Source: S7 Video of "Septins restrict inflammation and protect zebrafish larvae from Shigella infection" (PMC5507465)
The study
The authors inject the bacterium Shigella flexneri into the hindbrain ventricle, a fluid-filled brain cavity, of living, anaesthetised zebrafish larvae. They ask what septins, a family of cytoskeletal proteins, do in host defence and inflammation.

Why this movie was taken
It shows the septin-depleted condition. The larva was injected as an early embryo with a morpholino against Sept15 (an ortholog of human SEPT7), then infected at 3 days post fertilization with a low dose (0.5-3 x 10^3 CFU) of S. flexneri M90T. A control-morpholino larva was filmed at the same time and is a separate movie. Red: dsRed in neutrophils (lyz:dsRed). Green: GFP made by the bacteria. Yellow: overlap of the two in projection. Macrophages carry no marker of their own. Single panel; confocal maximum intensity projection of 2 µm optical sections, one image every 2 min for 20 h, starting 20 min after infection (clock 0). Scale bar 50 µm.

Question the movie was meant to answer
How do neutrophils and bacteria behave and interact over time in a Sept15-depleted larva, and what becomes of each?

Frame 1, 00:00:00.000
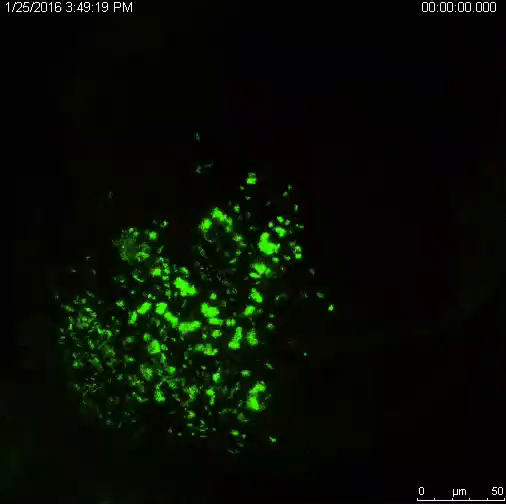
The hindbrain ventricle has just become an infection site: GFP-making Shigella occupy a patch roughly 170 µm across, and no dsRed neutrophil is yet recognisable among them. Many bacteria are scattered as fine specks, probably single cells or small groups suspended in the ventricular fluid or resting on its lining. Others form bright masses several micrometres across, a few of them curved around a dark centre. At 20 minutes there has been little time for growth, so these masses are more likely clumped inoculum or bacteria gathered in or on host cells. Unmarked macrophages could be holding some of them, but this frame cannot show that.

In zebrafish larvae, macrophages usually reach injected Shigella early, while neutrophils arrive from blood and nearby tissue, engulf bacteria and do much of the killing. Shigella can resist by surviving in phagocytes and killing them. Septins assemble into filaments with actin and membranes, and in infected cells they can cage cytosolic Shigella; they may also restrain inflammatory signalling. With Sept15 depleted, the test is whether neutrophils arrive, take up and destroy the bacteria, or whether bacteria multiply and neutrophils die. This starting state precedes visible recruitment, so it shows no septin effect yet; that also needs the control larva.

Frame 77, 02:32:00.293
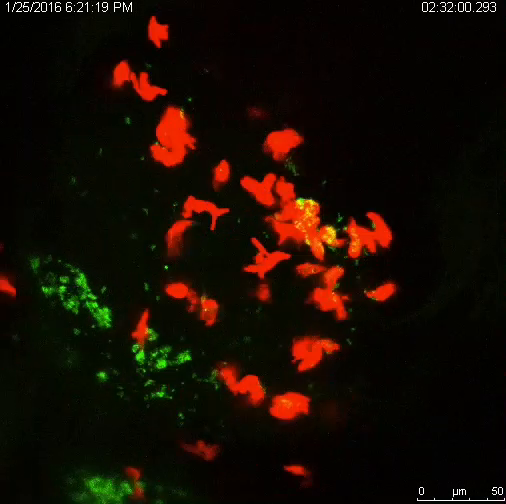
Neutrophils have mounted a fast, massive response, so Sept15 depletion has not prevented recruitment or apparent uptake. The first dsRed cell appeared beside the ventricle at 8 minutes, and one overlapped bacteria by 40 minutes. A cluster had formed by 64 minutes on one side of the ventricle, massed by 88 minutes, and about 25-30 neutrophils now spread through it. Bacterial products and host chemoattractants probably draw them in. The tight cluster resembles swarming, which in zebrafish wounds depends on neutrophil-made LTB4 (PMC7372224).

The clearest candidate for uptake came mid-ventricle: a neutrophil touched a compact bacterial clump at 2:12, overlay it at 2:16, and by 2:20 the clump had gone and GFP-bearing neutrophils lay beside its site. GFP puncta also fill several clustered neutrophils, though projection could stack separate cells.

However, GFP-bearing area had already fallen by over 40% in the first 75 minutes, largely before neutrophils massed. Dispersal of loose aggregates, movement out of depth, uptake by unmarked macrophages or bleaching must explain much of that. Rounded bacterial groups persist across the ventricle. Most neutrophils look polarised, hence probably alive; whether they kill their cargo is still open.

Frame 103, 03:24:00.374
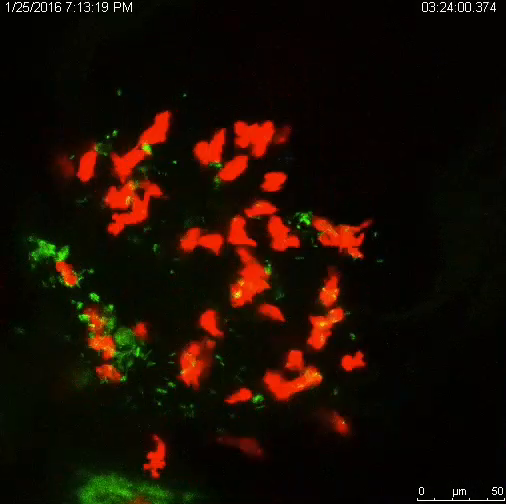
Neutrophils have carried the attack in force to the bacterial reservoir on the opposite side of the ventricle. Single cells had visited it earlier, but several were there together by 2:48, and the large groups have since broken into smaller ones. The bacteria there have been rearranged more than removed, because the GFP-bearing area of the reservoir is about the same as at 2:36. Several neutrophils among them overlap GFP puncta, consistent with uptake, perhaps of bacteria first held by unmarked macrophages.

The original swarm is dynamic: neutrophils packed tightly around 2:44-2:56, loosened, regrouped by 3:16 and are now dispersed, probably as local attractant signals rise and fall. Its GFP-laden cells look less bright, which could mean killing, GFP quenching in acidic phagosomes or cells moving apart.

A smooth, round GFP body about 13 µm across was cupped by neutrophils at 3:16-3:20. A matching body, probably the same one, now lies some 30 µm away beside the reservoir. Shigella lacks flagella, so a crawling host cell, perhaps a bacteria-laden macrophage, is a likely carrier, though neutrophils or fluid could have moved it. Rods are scattered nearby. About 30 neutrophils remain, mostly still changing shape and position, so neither widespread neutrophil death nor bacterial overgrowth is evident yet.

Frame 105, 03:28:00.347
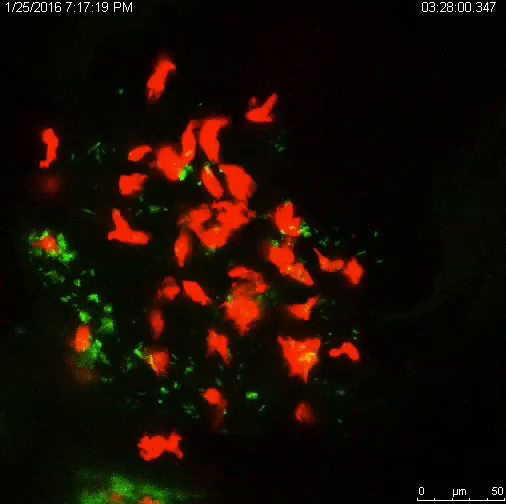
The smooth, round GFP body beside the attacked bacterial groups has gone within four minutes, leaving separate rods and small clumps around its site and a hazy GFP patch by a neutrophil lower in the reservoir. If it was a bacteria-laden host cell, it was already moving quickly, so travel out of the imaged depth or engulfment by a neutrophil would explain its loss as well as rupture would.

Neutrophils make brief, shifting contacts rather than staying to clear this reservoir. Most of those overlapping its lower groups have moved off; one remains there, and another near the vanished body overlaps GFP. Farther along, a neutrophil now sits inside a clump that had one at its edge, with bacteria still around it.

Toward the middle of the ventricle, neutrophils have regrouped into a ring-like cluster containing little GFP. Dense bacteria are therefore not needed there; neutrophil signals or an unmarked dying cell could be the attractant. One neighbouring cluster has a dim, mottled dsRed portion, possibly a damaged neutrophil or simply a deeper one. Most neutrophils remain polarised.

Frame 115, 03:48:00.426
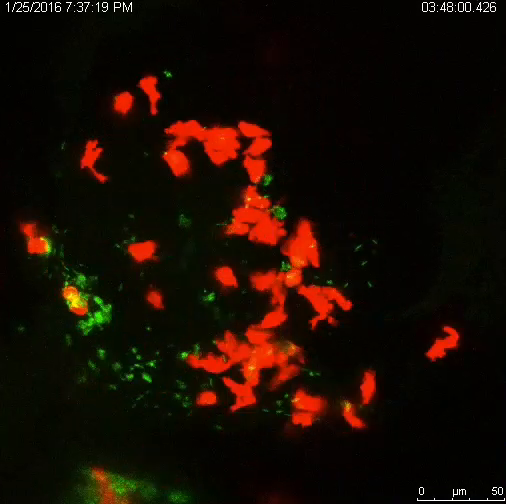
Neutrophils have redistributed into a loose chain along the side of the ventricle away from the bacterial reservoir, leaving its middle sparsely occupied. The earlier ring-like cluster broke up and others formed, so the attractant sources are probably short-lived and shifting.

At the reservoir, about five neutrophils gathered by 3:36, but only two remain there now. One is rounded and strongly overlaps GFP, suggesting a heavy bacterial load, though projection could add to it; rounding might mean stress or simply a pause in migration. The bacterial groups have drawn into one main clump beside it, while many rods lie free nearby, mostly without neutrophils.

A broad GFP mass appeared there at 3:36, was overlapped by a neutrophil at 3:40 and was gone by 3:44, so GFP-filled bodies come and go here within minutes, by movement in depth, uptake or breakup. The dim, mottled neutrophils were followed by a bright cluster at that site, making depth likelier than damage. One neutrophil with no visible GFP now lies well outside the infected area, perhaps departing. Most stay polarised, with no widespread death.

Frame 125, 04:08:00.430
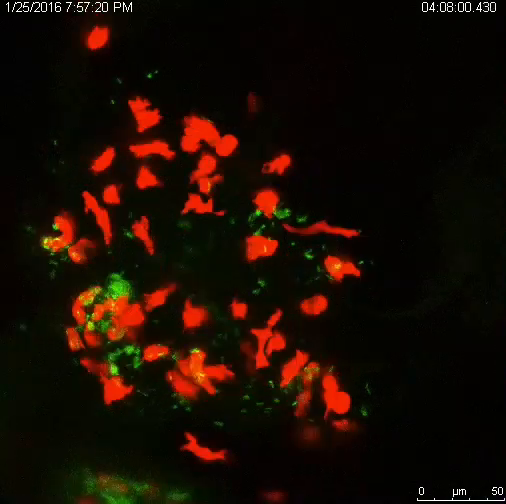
Neutrophils have swung back to the bacterial reservoir and now engage it in force. Two were there at 3:48; several overlapped its main clump by 4:00, and by 4:08 roughly eight to ten pack around and among the bacteria, many with internal-looking GFP. This revises my view that neutrophils make only brief contacts there. Attractants from bacteria, damaged host cells or the first neutrophils probably drive the convergence, as the loose chain on the other side breaks up.

The free rods nearby were reached by 3:52 and have thinned, consistent with uptake, although others persist. A rounded GFP mass about 15 µm across borders the cluster and a GFP ring lies below it; either could be a bacteria-laden macrophage or simply a bacterial aggregate.

Across the ventricle, rounded bacterial groups became looser clumps after neutrophil contact, suggesting disruption without complete clearance. A new neutrophil appears to have entered from outside, so recruitment probably continues. Most remain polarised, with no clear wave of death.

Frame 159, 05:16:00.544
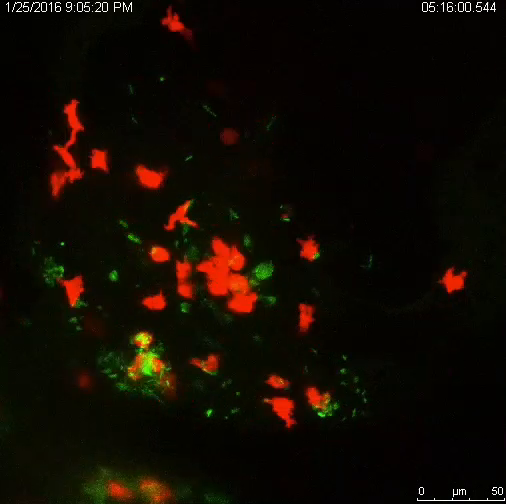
Neutrophils have brought visible bacteria to their lowest level so far, but bacteria persist as fewer neutrophils remain in view. GFP-bearing area bottomed near 4:48 at about a third of its starting value. The swarm broke up the reservoir's main clump by about 4:40, then its engagement shifted some 40 µm toward the lower groups and was massive at 4:56. Now only a few neutrophils remain there, rounded and strongly overlapping GFP, amid a bright mass fringed with rods. Incomplete killing, local growth or release from host cells could explain that residue.

Visible neutrophils have fallen from roughly 40 to about 30, mostly since 5:04. Some probably left or moved out of depth; one lies well outside the infection. One may have lysed: a smooth, spherical neutrophil about 11 µm across, apparently the same cell seen since 4:12, lost most of its dsRed between 5:12 and 5:16 while keeping nearly the same place and outline. Leakage through a ruptured membrane would do this, though sinking out of focus could look similar.

About eight others have bunched mid-ventricle beside a rounded GFP body, perhaps a bacteria-laden macrophage. Longer rods in the sparsely patrolled upper ventricle suggest growing or undivided Shigella, but not yet overgrowth.

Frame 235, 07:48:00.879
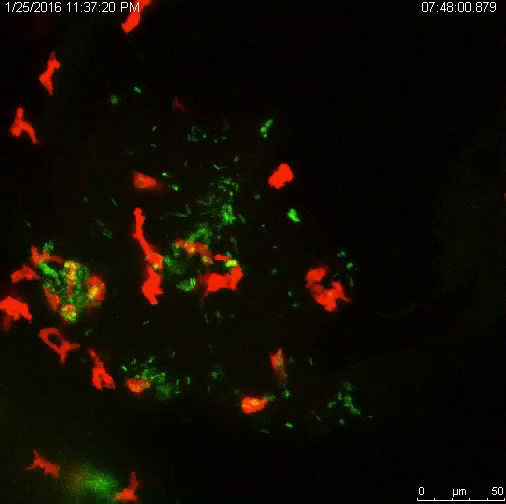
The infection is shifting toward bacterial persistence and probably multiplication. GFP-bearing area stayed near its low point until about 7:15 and then began to climb. Rods became more numerous through the middle and upper ventricle by about 6:56 and now form a tangled patch roughly 60 µm long. Growth between neutrophil visits probably drives this, although release from host cells could add bacteria.

The mid-ventricle swarm had dispersed by 5:44, then smaller groups re-formed around the bacteria. At the reservoir, GFP-laden neutrophils gave way by 5:36 to several rounded, bacteria-packed bodies about 13 µm across with little dsRed. These could be infected macrophages or dying neutrophils that lost dsRed. From about 6:52 the group shifted some 30 µm toward the ventricle's edge; because Shigella lacks flagella, host cells probably carried it, though fluid or tissue drift is possible. Several neutrophils now surround and overlap it, many containing GFP.

Near the reservoir, one GFP-poor neutrophil rounded into a smooth sphere by 5:28 and was apparently elongated again by 5:40, so rounding alone does not mean death. About 20-25 neutrophils remain visible, several outside the main infected area; about 30 were present at 5:44. Departure and death both remain possible, and no neutrophil is clearly seen bursting.

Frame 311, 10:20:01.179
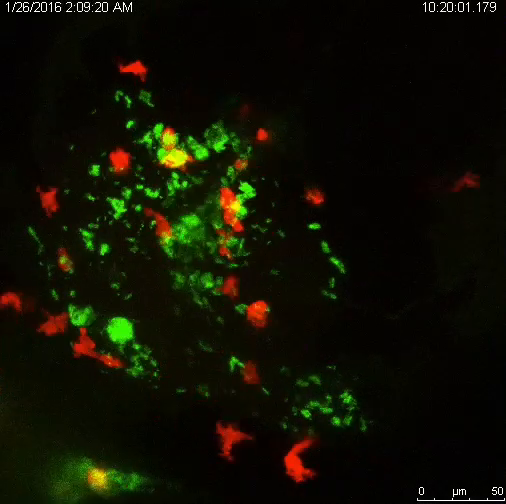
Shigella are now outpacing local neutrophil control. Brighter rods and compact clumps spread through the middle and upper ventricle, and a previously sparse patch on the far lower side has filled in. The GFP-bearing area rose steadily, about 2.7-fold since 7:48, equivalent to doubling in a little under two hours. Such dispersed, sustained gain favours multiplication at many sites, probably with some release from host cells; stronger GFP expression could contribute to the brightness, but not easily to the added clumps.

Neutrophils still engage the infection: they massed around the mid-ventricle bacteria near 9:04 and were still among them at 9:48 without clearing them. About 20 remain visible, so numbers have roughly held, but many that were long and branched are now compact, and small dsRed pieces lie among the bacteria. Two in the upper ventricle overlap GFP heavily. This suggests stress and perhaps neutrophil death, though pausing and depth could look similar.

The edge reservoir lost its dsRed overlap, then broke up. Smooth GFP-filled bodies, one now about 16 µm across, recur nearby; they are probably heavily infected or dying host cells, possibly macrophages.

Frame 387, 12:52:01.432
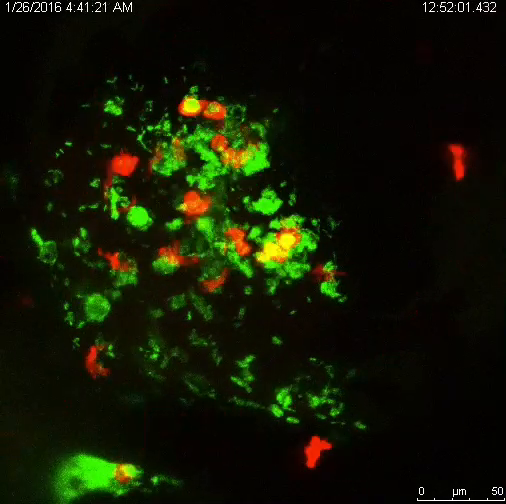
Shigella are now overgrowing the middle and upper ventricle even though neutrophils are still massing on them. Neutrophils converged there by 11:12-11:36, yet the clumps kept enlarging and were dense by 12:24; the GFP-bearing area has nearly doubled since 10:20. Local multiplication best explains this, although neutrophils may also gather bacteria or release them when they die.

About 17-20 neutrophils remain visible and some arrived from outside, so failed recruitment is not the main problem. Many are rounded and strongly overlap GFP; one has a GFP-filled core within a dsRed rim, consistent with a heavily loaded phagocyte. Dim, ragged dsRed among the upper clumps suggests damaged neutrophils, but no lysis is clearly seen.

One grainy GFP body about 16 µm across has persisted since about 11:30 near the ventricle's edge, probably a bacteria-packed macrophage. Outside the main infection, a tapered GFP structure has brightened sharply, with a dsRed cell staying beside it. The site is not new: dim GFP was there within the first hour, and neutrophils visited it from about 4:30. It is probably a tissue pocket or group of cells seeded early, where bacteria are now growing.

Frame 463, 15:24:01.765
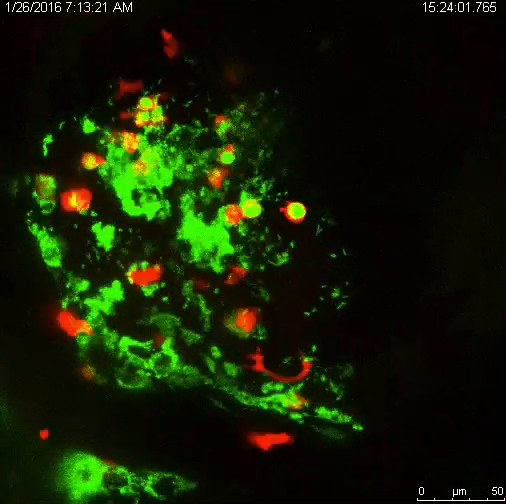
Shigella growth has now overtaken containment, although neutrophils keep coming. GFP-bearing area is about 1.5 times that at 12:52, and by 15:24 the scattered upper and middle clumps have consolidated into two dense masses, about 50 and 37 µm long. Multiplication is the likeliest driver, with aggregation and bacteria released from host cells perhaps contributing.

GFP-poor, irregular neutrophils gathered around the infection at 14:32-14:56, so recruitment still works; about 20-25 are visible now. Inside, many have become compact spheres with a GFP-filled core and a thin dsRed rim. These are probably bacteria-packed neutrophils that have almost stopped migrating. One at the edge of the core has stayed near the same place since about 15:04, yet put out a short dsRed tail at 15:12, so it was not simply a dead shell.

The grainy body near the ventricle's edge stayed round until about 14:00, when a neutrophil touched its border, and had collapsed into an irregular clump by 14:08, consistent with host-cell rupture or dispersal. Bacteria along the lower edge now outline dark, cell-sized spaces, suggesting growth around or within lining cells. The separate tapered site persists, now mottled with voids. From this larva alone, none of this can be assigned to Sept15 loss.

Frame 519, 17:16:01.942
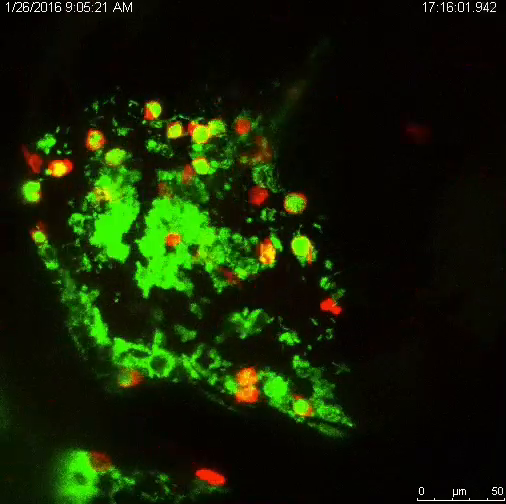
Neutrophils are still being recruited, but the infection appears to be turning them into bacteria-loaded, rounded cells. GFP-poor, elongated neutrophils arrived from 15:44 and massed along the side of the ventricle by 16:20. They reached the lower lining by 16:56. At 17:16 few polarised cells remain, and a rounded, GFP-overlapping pair sits where elongated ones had been. Uptake and rounding probably explain this, though departure or replacement is possible.

About a dozen compact spheres, roughly 12 µm across, now ring the bacterial core. Many have GFP-filled centres and thin dsRed rims or caps; a few show almost no dsRed. Some are probably neutrophils dying or losing cytoplasm, and some may be macrophages. A few were not yet inert: one had a dsRed stalk or tail at 16:32-16:40, and spheres at the core's edge changed position over tens of minutes, under their own power or pushed by neighbours. Filling therefore need not mean prompt bursting.

The two dense Shigella masses merged by 15:48, then separated and re-formed, with the larger now nearly 60 µm long. They therefore behave as loosely cohesive growth, reshaped perhaps by fluid or neutrophils. Bacteria still outline the same lower-lining spaces, while the separate site's tail has thinned.

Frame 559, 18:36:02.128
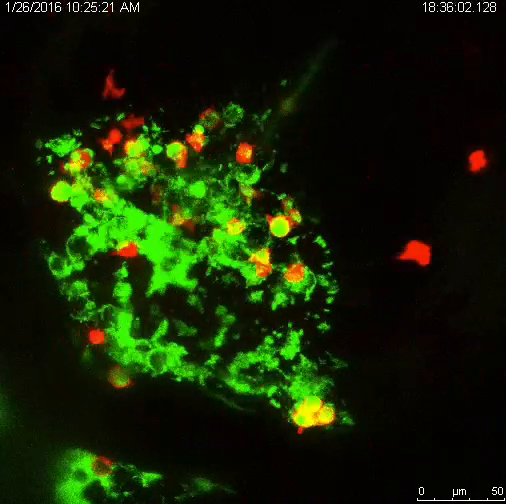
Neutrophil supply continues, but Shigella hold the ventricle and are spreading along its lining. Long, GFP-poor neutrophils were active around the core at 17:56-18:08 without clearing it. Two now lie well outside the infection, either arriving or departing. Within it, most are rounded or fragmented and overlap GFP, and three GFP-loaded ones have clumped at the tapered end of the lower lining.

One GFP-filled sphere with a thin dsRed rim has stayed at the core's edge since about 17:28, and a dim neutrophil below the lining has barely moved. This strengthens the case that loaded neutrophils stop migrating but can remain intact for over an hour; whether they are still alive is unclear.

The dense masses joined, split and rejoined into a narrower band about 80 µm long, so the core has been reshaped more than clearly enlarged. Beyond it, bacteria now outline additional round, dark spaces along the side lining, probably host cells with Shigella on or inside them. Multiplication there is likely, though bacteria shed from the core could contribute.

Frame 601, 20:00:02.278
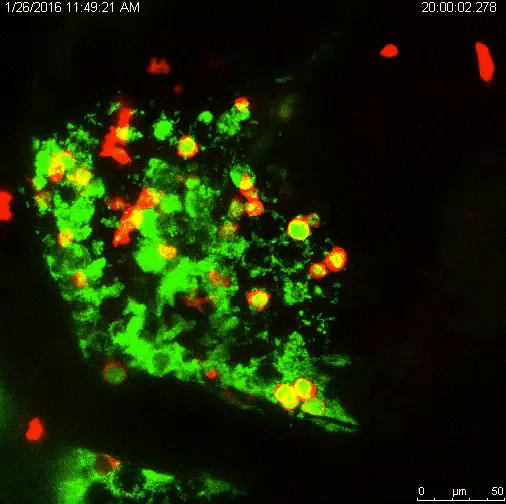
Shigella end the movie uncontained, although their visible expansion has nearly stopped: GFP-bearing area rose only about 4% since 18:36. Crowding, local limits to growth or overlap in projection could flatten it. Bacteria have been redistributed instead. The 80 µm core broke into separate lumps between 18:48 and 19:04, as neutrophils sat at its gaps. Their movement may have helped pull apart a loosely cohesive mass, though fluid flow could too. Meanwhile bacteria thickened along the side lining, through growth or relocation from the core.

Polarised, GFP-poor neutrophils keep moving through surrounding tissue, and by 20:00 they mass in streams beside the upper bacteria and the core. Supply therefore has not run out at 20 hours.

GFP-loaded neutrophils mostly stay put. The rimmed sphere at the core's edge has lasted about 2.5 hours, and the lower trio remains throughout. Similar spheres now sit nearby, where a neutrophil still had a long process at 19:32, suggesting continued rounding. These cells may be dying or dead without bursting, and could shelter live bacteria. In the control-morpholino larva filmed alongside, almost no GFP was left by about 13 hours. The contrast fits a Sept15 effect, though a single pair of larvae cannot prove it.

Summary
Neutrophils act as mobile phagocytes drawn to bacteria and probably to signals from damaged cells, so infection depends on whether they kill Shigella faster than it multiplies. At clock 0 bacteria were scattered across the ventricle without visible neutrophils. The first neutrophil appeared beside it at 0:08 and one overlapped bacteria by 0:40; they had massed by 1:28 and numbered about 25-30 by 2:32. GFP-bearing area fell to about a third of its starting value by 4:48, but much of that loss came in the first 75 minutes, before neutrophils massed. Until about 5:16 they swarmed, dispersed and regrouped, and many overlapped GFP, consistent with uptake.

From about 7:15 the GFP-bearing area climbed, at first doubling in about two hours, then more slowly, to roughly seventeen times its low point by 20:00. Dense masses had formed by 15:24, while bacteria outlined cell-sized spaces along the lining. Recruitment continued, but many neutrophils inside the infection became compact spheres with GFP cores and thin dsRed rims, and some stayed put for hours. By 20:00 Shigella filled much of the ventricle while polarised, GFP-poor neutrophils were still arriving.

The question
In this Sept15-depleted larva, neutrophils are recruited quickly, contact bacteria and apparently engulf them (a clump vanished under a neutrophil at 2:12-2:20), but they do not clear the infection. Bacteria decline, persist (7:48), then overgrow (15:24, 20:00). Many neutrophils end rounded, GFP-loaded and immobile, possibly dying or dead; others depart or leave the imaged depth. One spherical neutrophil lost most of its dsRed within four minutes (5:12-5:16), the best candidate for lysis, but depth could mimic this and there is no death marker. Projection leaves some uptake uncertain, and GFP does not prove that bacteria are alive.

In the control-morpholino larva filmed at the same time, neutrophils also swarmed, but GFP declined after about 6 hours and was nearly gone by 13. That fits a need for Sept15 in neutrophil control, although the morphant started with more visible GFP and each condition here is one larva. A review reports that Sept15 morphants are more susceptible and neutropenic, that raising neutrophil numbers did not rescue them, and that the difference requires the bacterial type III secretion system (PMC5894947). Sept15 null mutants also carry more bacteria at 24 hours at 28.5°C (PMC10952258).

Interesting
First, rimmed, GFP-filled neutrophils persist, one for about 2.5 hours. The control larva also has rounded neutrophils with GFP cores near 10 hours, but theirs are dimmer and GFP later disappears there. Rounding may therefore be a normal stage that fails to end in killing here; one rimmed cell even put out a tail at 15:12. They could be cells that shelter growing bacteria. I am confident of the persistence, but not of viability or growth. Optical sections with a membrane-integrity dye and a bacterial division reporter would test this.

Second, bacteria outline dark, cell-sized spaces along the ventricle lining from about 15:24. Shigella may be invading or coating lining cells and gaining a niche beyond phagocytes. The pattern is clear, the location inside cells uncertain. A membrane-labelled lining and an invasion-deficient (T3SS) mutant would distinguish these.

Third, neutrophil clusters form and dissolve repeatedly, including a ring-like one with little GFP at 3:28. Neutrophil signals or unmarked dying macrophages could drive them, perhaps diverting cells from bacteria. I am confident of the dynamics, but the cause is a guess. Blocking LTB4 signalling, and filming with a macrophage marker and a death dye, would test both.

